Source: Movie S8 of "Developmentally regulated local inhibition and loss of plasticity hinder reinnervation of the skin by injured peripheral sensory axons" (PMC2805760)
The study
The authors use a femtosecond laser to cut peripheral axon branches of trigeminal sensory neurons in the head skin of live zebrafish embryos and larvae, and film what follows at different developmental stages.

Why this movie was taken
It probably belongs to the transplant experiments. Wild-type cells were placed in neurogenin-1 morphant hosts, which lack somatosensory neurons of their own, leaving one trigeminal neuron without neighbours; controls used wild-type hosts. This one is most likely an isolated neuron cut at 30 hours post-fertilization. The neuron carries a fluorescent reporter (GFP in most of the study), shown in white on black. Single panel, confocal time-lapse; the yellow arrow in the first frame probably marks the cut site. Imaging in the study lasted about 12 h or more; no clock, frame interval or scale bar is visible in the frames supplied.

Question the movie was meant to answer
When a cut axon has no neighbouring sensory axons, where does it grow relative to the skin area it occupied before?

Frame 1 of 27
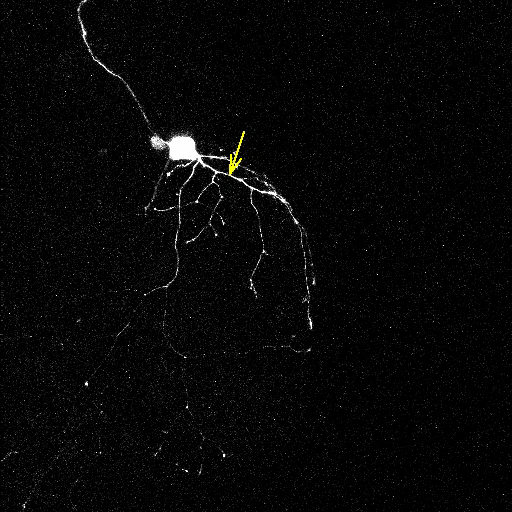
A single trigeminal sensory neuron fills the reporter from its cell body to its finest endings, so its whole reach into the head skin can be followed. The long unbranched process leaving one side of the soma is probably the central axon, which in these neurons carries touch signals to the hindbrain. From the other side, several peripheral axons fan out and branch; in zebrafish these end freely among the epidermal cells, where they detect touch and noxious stimuli. The dim rounded body beside the soma could be a second, weakly labelled cell or a swelling at the base of the central axon.

In other work, growing sensory arbors repel one another on contact, and this helps divide the skin into territories. Removing neighbours tests whether that repulsion also steers regrowth. No other arbor is labelled here, but unlabelled neurons would be invisible, so isolation rests on the probable morphant host.

The arbor looks intact: the arrowed branch is still continuous and its distal part is not fragmented, so this is either before the cut or too soon after it for degeneration. A cut there would detach the long outer branches but spare the side branch nearer the soma. A thin, beaded sibling axon runs alongside and meets the doomed segment, so the neuron's own branches could also influence regrowth.

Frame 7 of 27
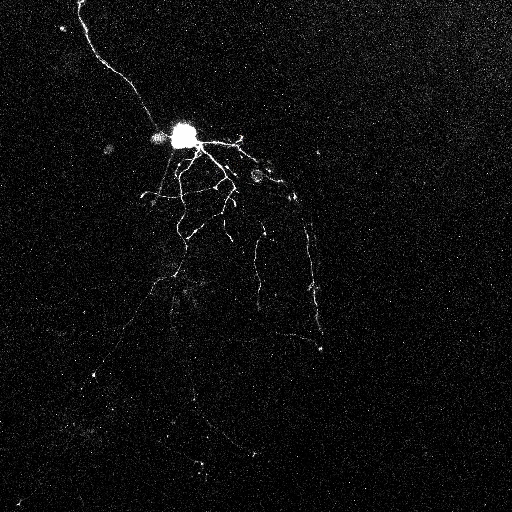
The neuron has lost the arrowed axon: the thick trunk beyond the cut is gone, and the side branch just short of it survives on its connection to the soma. Frames 1 to 6 repeat one still image, so the cut and the time since it were not filmed. The trunk's loss fits degeneration of axon separated from its cell body. Clearance is incomplete: the inner outer branch persists as a detached, beaded strand. Its tip lies farther out than before, so it grew either before the cut or briefly after it. The outermost strand also remains, but because the sibling axon ran along it, I can't tell which axon it belongs to. A dim round body now sits about where the lost trunk branched. It may hold engulfed trunk debris, since larval zebrafish keratinocytes take up axon debris [PMC10110399], but that is a guess.

Just beyond the surviving branch point, a short beaded process points outward; it could be stump remnant or first regrowth. The sibling is patchy farther out. The spared side branch has lengthened: one tip extends farther past the descending axon it already crossed, and another now reaches that axon. Crossing suggests that repulsion between this neuron's own branches isn't absolute, unless they lie at different depths.

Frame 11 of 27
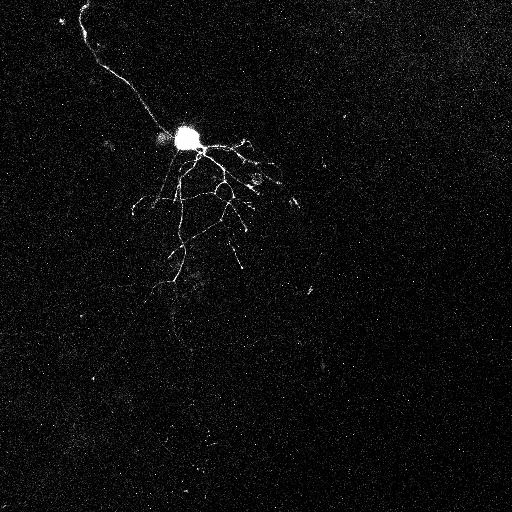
The neuron has now lost the rest of its detached arbor and begun growing toward the emptied skin. The inner and outer strands both persisted through frame 8, then collapsed together by frame 9, leaving only specks. That lag followed by abrupt fragmentation is typical of Wallerian degeneration, in which a severed axon dismantles itself and neighbouring cells usually clear the debris. Their shared timing suggests the outer strand also belonged to the severed axon.

From near the cut, probably the stump, the short beaded process is now regrowth: it reaches the dim round body by frame 9, splays several tips, then passes beneath it. Neighbouring twigs extend toward the vacated area too. The sibling axon's bright far end looks detached at frame 11, but a faint thread tied it to the axon at frames 9 and 10, so it is probably living axon on a dim shaft. So regrowth is heading back toward the former territory but covers little of it yet.

The spared side branch now clearly crosses the descending axon at a second site, and by frame 10 a fine twig joins it to a sister branch, closing a small ring. Contact seems not to have stopped either, though depth is unresolved. The descending axon's far endings have faded, through loss or a focus change.

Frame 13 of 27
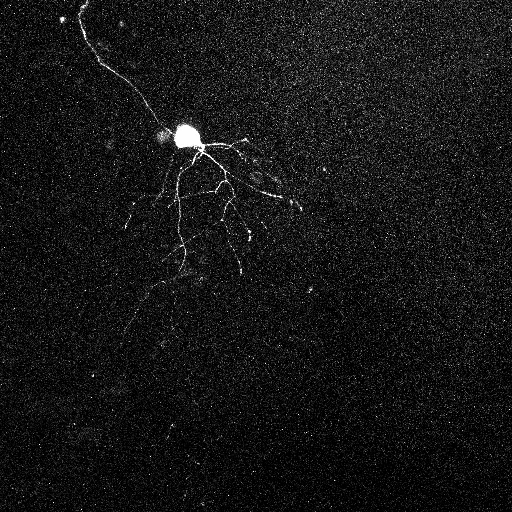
The neuron is driving its regrowth through one dominant process, which advances steadily outward into the skin emptied by degeneration. The process from near the cut had splayed several tips at frame 11. It is now a single, thick-ended shaft well past the round body. In other growth cones, one branch is often stabilized while competing ones withdraw, and that probably happened here. The nearest spared twig keeps pace, lengthening about as far over these two frames, so uncut branches are colonizing the emptied skin too.

The dominant tip has come close to the sibling axon's bright far end. At frame 12 a faint thread again joins that end to the sibling's outer branch, which supports its being that axon's living tip. A gap still separates it from the regrowing tip, so this doesn't yet test whether the two repel.

Elsewhere two more twigs have lengthened modestly, and the spared side branch extends a little farther on the opposite side, so growth is not confined to the vacated territory. One descending ending is traceable again at frame 12, suggesting its earlier fading was at least partly a detection effect. The noisier current frame makes other dim endings unreliable evidence of retraction.

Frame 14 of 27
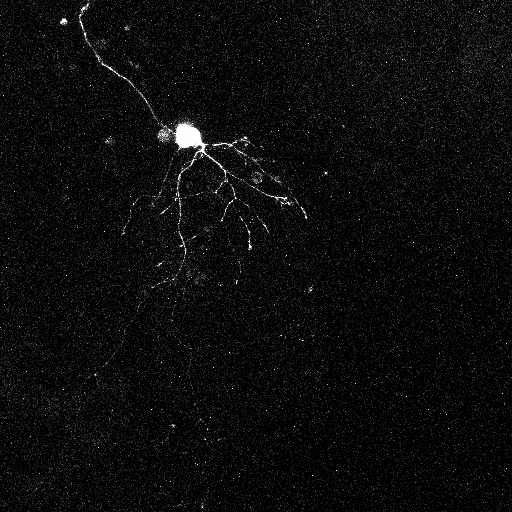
The neuron's dominant regrowing process has slowed, and its single thick tip has splayed into several short prongs as it arrives at the sibling axon. No gap between the foremost prong and the sibling can be resolved now, though they may lie at different depths. In wild-type zebrafish, a sensory growth cone touching another axon, even of its own neuron, usually retracts or turns away [PMC9596160]. The pause could be the start of such a response, but no retraction is visible, and growth cones also pause and spread during ordinary exploration.

The sibling is alive out to its far end. A faint, nearly continuous thread leads to the bright outer segment, whose tip has advanced further outward. The sibling is therefore recolonizing the vacated skin alongside the regrowing process.

The twigs below have also lengthened, as has the spared side branch on the opposite side. The descending axon's long, thin endings are traceable again in this cleaner frame, so their earlier disappearance was mostly dim signal rather than loss.

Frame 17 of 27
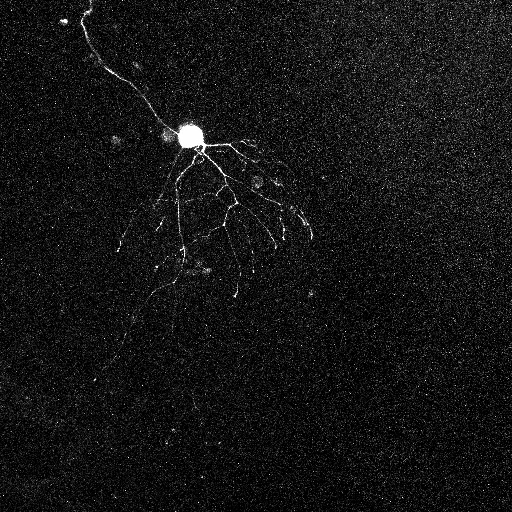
The neuron resolves the dominant process's pause by branching. The splayed prongs have become two arms: one bends away from the sibling axon and grows outward steadily between it and the nearest twig, while the other lies right beside the sibling by frame 16 and by frame 17 has lengthened along it. The turning arm could be avoiding its sibling, but the second arm's growth alongside it argues against strong, uniform repulsion. In wild-type trunk sensory axons such running together is rare [PMC9596160]. Actual contact can't be resolved here, and the two may lie at different depths.

The sibling's tip and the twigs below also advance a little in almost every frame, fanning outward with gaps between them. That spacing would suit even skin coverage and might reflect weak self-avoidance, though growing outward from a common origin could produce it too. The spared side branch keeps lengthening on the opposite side, so the neuron is expanding generally as well as refilling emptied skin. At the arbor's base, a short, curled sprout has become clearer. The descending axon's farthest endings are dim again in the noisier frame, which doesn't show loss.

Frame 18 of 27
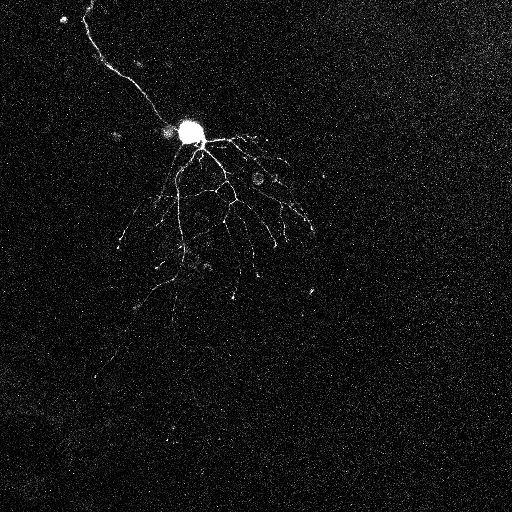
The neuron keeps filling the emptied skin, but its tips grow at different rates. After allowing for the whole neuron's small drift, the arm that turned away from the sibling axon and two twigs nearer the descending axon advance clearly, while the nearest twig gains little. The sibling's own foremost tip and the arm running beside it both hold still. That shared pause could be local repulsion, though one interval can't separate it from the usual stop-and-go of growth cones. The dominant process is dim near its origin, probably from a focus change, since its outer arm still advances.

The sibling's upper branches are also extending or brightening outward, and the curled sprout at the arbor's base has straightened into a short process. The fine twig bridging the spared side branch and its sister is still traceable, as it was around frame 10, so the ring looks long-lived. If the branches truly touch, this again argues against absolute self-repulsion, but they may only overlap at different depths.

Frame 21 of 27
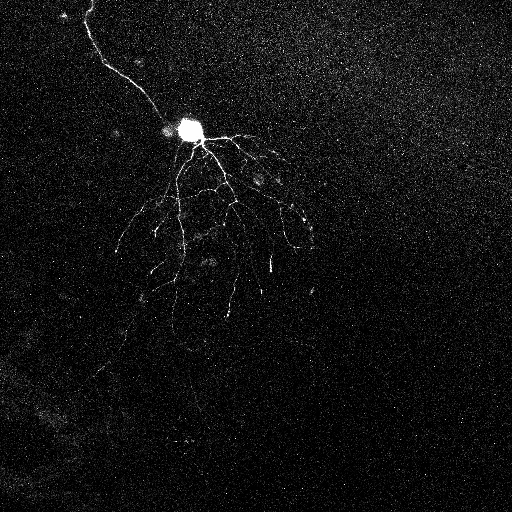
The neuron keeps refilling the vacated skin, but its regrowing arm now changes course. The arm that had turned away from the sibling axon hooks from frame 19 and by frame 21 runs sideways toward the sibling, whose own foremost tip has resumed its outward advance after the pause at frame 18. If avoidance caused the arm's earlier turn, it was weak or temporary, since the two paths now converge. A gap still separates them, and the arm may simply be following local skin cues.

The nearest twig advances steadily behind a bright, thickened tip. Such a tip probably marks an active growth cone. Its shaft is dim but was continuous a frame earlier. Two twigs closer to the descending axon also lengthen at a similar pace, while the spared side branch gains little, so growth is now strongest in and beside the emptied area.

The ring's bridge is lost in the noise at frame 19 but traceable again at frame 21, so that gap is probably dim signal rather than withdrawal. The basal sprout keeps changing shape.

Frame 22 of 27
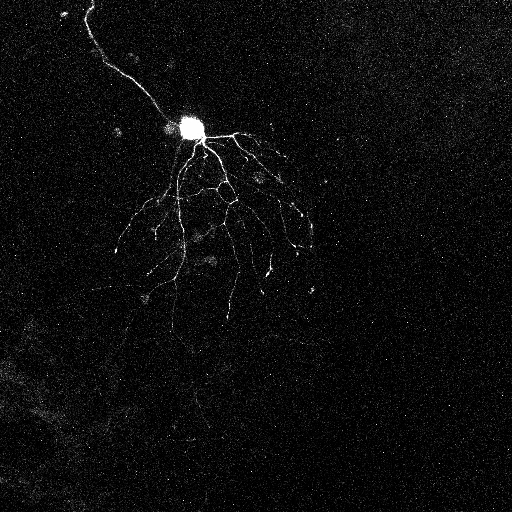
The neuron's regrowth has shifted from straight extension to steering and branching, and its own branches are meeting. The hooked arm now reaches almost to the sibling axon's foremost tip, with only a sliver of gap between them, and that tip has stopped advancing. A short spur pointing outward from the arm's bend has become clearer. In wild-type zebrafish, contact between a sensory neuron's own branches usually makes one retract or turn [PMC9596160], so this near-meeting is the movie's clearest chance to see self-repulsion, though the two may lie at different depths.

The nearest twig's thick growth cone, which had been heading outward, now veers toward the descending axon after a small advance, and its shaft is again partly traceable back into the arbor. That turn takes it away from the regrowing arm, but a wide gap separates them, so a local skin cue is as likely as self-avoidance.

The fine bridge between the spared side branch and its sister is clear, closing the small ring. If the branches touch, strict self-repulsion is less likely there. The basal sprout is more sharply kinked.

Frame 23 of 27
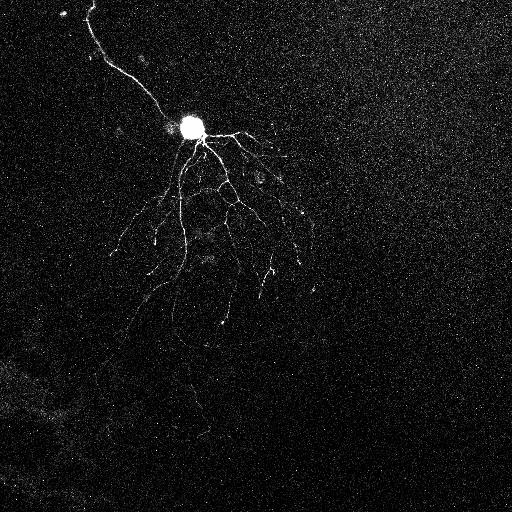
The neuron resolves its near-meeting by switching the arm's direction. The outward spur I noted at frame 22 is now the arm's leading tip, extending farther into the vacated skin, while the sideways hook toward the sibling axon is no longer visible. The hook was probably withdrawn as the spur was stabilized. Its loss one frame after nearly reaching the sibling's tip is what contact repulsion would produce, but the noisier frame also dims the nearby sibling, so the loss isn't certain.

The nearest twig commits to its turn: a slender new segment runs beyond the bend toward the descending axon, while the former growth cone is left as a kink. This segment ends about where the next twig's tip stood a frame ago, and that tip can't now be told apart. The jump is also over twice the twig's usual step, so part of the segment may belong to the next twig. Either way, two of the neuron's branches have converged. The innermost twig and the spared side branch gain only a little.

At the arbor's base, a fine process now links the kinked sprout with a small segment beside the descending axon, suggesting the sprout has lengthened or brightened. The ring persists.

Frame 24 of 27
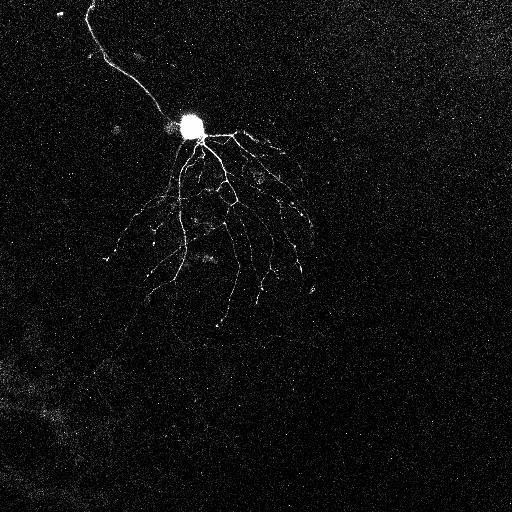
The neuron's regrowing arm has committed to its outward course. After allowing for slight drift of the arbor, its tip advances clearly into the vacated skin and carries a small spur just behind it. The sideways hook is still absent although the nearby sibling is now distinct, which supports withdrawal rather than dimming. Growth cones in other neurons often turn this way, keeping one trial branch and losing another. The hook had almost reached the sibling's tip before it went, so self-repulsion is a fair guess, but one event can't exclude an ordinary exploratory retraction.

The nearest twig's outer end, still inseparable from the next twig's, continues toward the descending axon, and a short spur remains where the former growth cone stood. The spared side branch also gains a little and ends in a small splay, so growth isn't confined to the emptied area.

The basal sprout now traces continuously from the arbor's base to the segment beside the descending axon. The side branch's second crossing of that axon is also clearer, further weakening strict self-repulsion unless they lie at different depths. The descending axon's farthest endings have dimmed again, which alone doesn't show retraction.

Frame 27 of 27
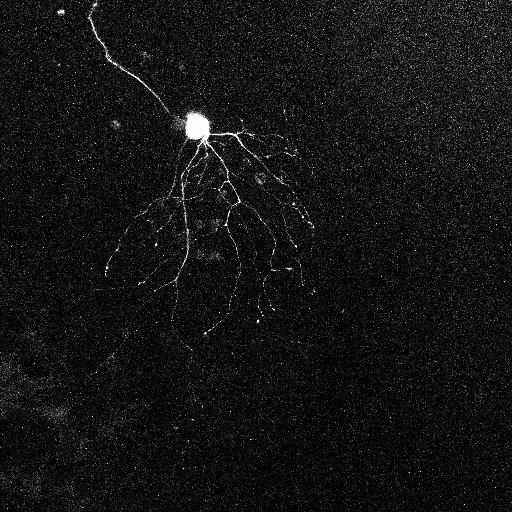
The neuron ends the movie still adding branches, with its own axons again occupying much of the emptied skin. The regrowing arm lengthens modestly on its outward course. The nearest twig's short spur curls, then straightens by frame 26 into a side branch pointing at the regrowing arm and ending close to it. That approach argues against strong repulsion at a distance, though contact isn't resolved. Its outer part now shows two diverging ends; this may be a fork, or the next twig crossing it.

The sibling's upper branches fan into more fine tips, but its foremost tip has gained nothing and is dim. The innermost twig lengthens and curves toward the descending axon, and the spared side branch gains ground. The basal sprout now reaches the descending axon and seems to run beside it. The ring's bridge remains traceable.

If this neuron is isolated, its former territory remained permissive, consistent with neighbours normally limiting regrowth. The neuron's age is another possible reason, since trigeminal axons cut after about 36 hours avoid their old territory [PMC3101194]. This movie alone can't separate these without the wild-type-host control.

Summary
A trigeminal sensory neuron serves the skin through freely ending peripheral branches. Cutting one leaves the rest alive, so its arbor can repair and rearrange itself. No clock is shown, so times are frame numbers. Frames 1 to 6 are one still image of the intact arbor; the cut was not filmed. By frame 7 the thick trunk beyond the probable cut was gone, but thin detached strands lasted through frame 8 and collapsed together by frame 9, as in Wallerian degeneration. A short process near the cut, possibly present by frame 7, was clearly growing at frame 9 and became a single dominant shaft by frame 13. It slowed and splayed on reaching a sibling axon at frame 14, then split: one arm ran along the sibling, and the other grew outward. This second arm hooked almost to the sibling's tip at frame 22, lost the hook by frame 23 and continued outward from a spur. The sibling and spared twigs also grew into the emptied skin, while the spared side branch lengthened on the opposite side. By frame 27 the cell had rebuilt a finely branched arbor, which was still adding tips.

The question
The cut axon grew back into the skin it had occupied. Allowing for drift, the regrowing arm ended about four-fifths as far from the soma as the old outer tip. A spared twig reached about as far as the old inner strand, and the outermost strip stayed empty. The bright speck in that strip is a leftover of the outer strand, present since its collapse at frame 9, not a new ending.

This answers the descriptive question partly. Return is clear, but several branches shared it and the movie ended during growth. Whether missing neighbours allowed it is not answered: isolation is inferred from the probable morphant host. In two other movies of the study, whose conditions I can't identify, cut neurons left most of the emptied skin unfilled. Age matters too: trigeminal axons cut after about 36 hours avoid their former territory, and uncut neighbours don't sprout into it [PMC3101194]. The age-matched wild-type-host control is needed.

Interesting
First, spared branches grew widely. From frame 11 to 27 the side branch's tip on the opposite side moved about three-quarters as far as the regrowing arm. This could be an injury response or ordinary developmental growth. I am confident of the growth, not its cause; uncut, age-matched isolated neurons would separate these.

Second, the neuron's branches respond unevenly to one another. In wild-type zebrafish, contact between sensory branches, even of one neuron, usually causes retraction or turning [PMC9596160]. The hook's loss after nearly reaching the sibling fits that. Yet one arm runs beside the sibling, the side branch crosses the descending axon, and a small ring first clear around frame 10 is still traceable at frame 27. Overlap in projection is clear, contact is not. High-resolution depth imaging, plus before-and-after measurement of tip speed at true contacts, would test it.

Third, a rounded, ring-like body appears by frame 7 about where the lost trunk branched, before the outer strands collapse, and stays to the end. If it holds debris, this came from the trunk; larval keratinocytes do engulf axon debris [PMC10110399]. Similar dim bodies lie away from the cut, so its identity is a guess. Labelled macrophages and epidermal cells would identify it, and blocking engulfment would test any effect on regrowth.

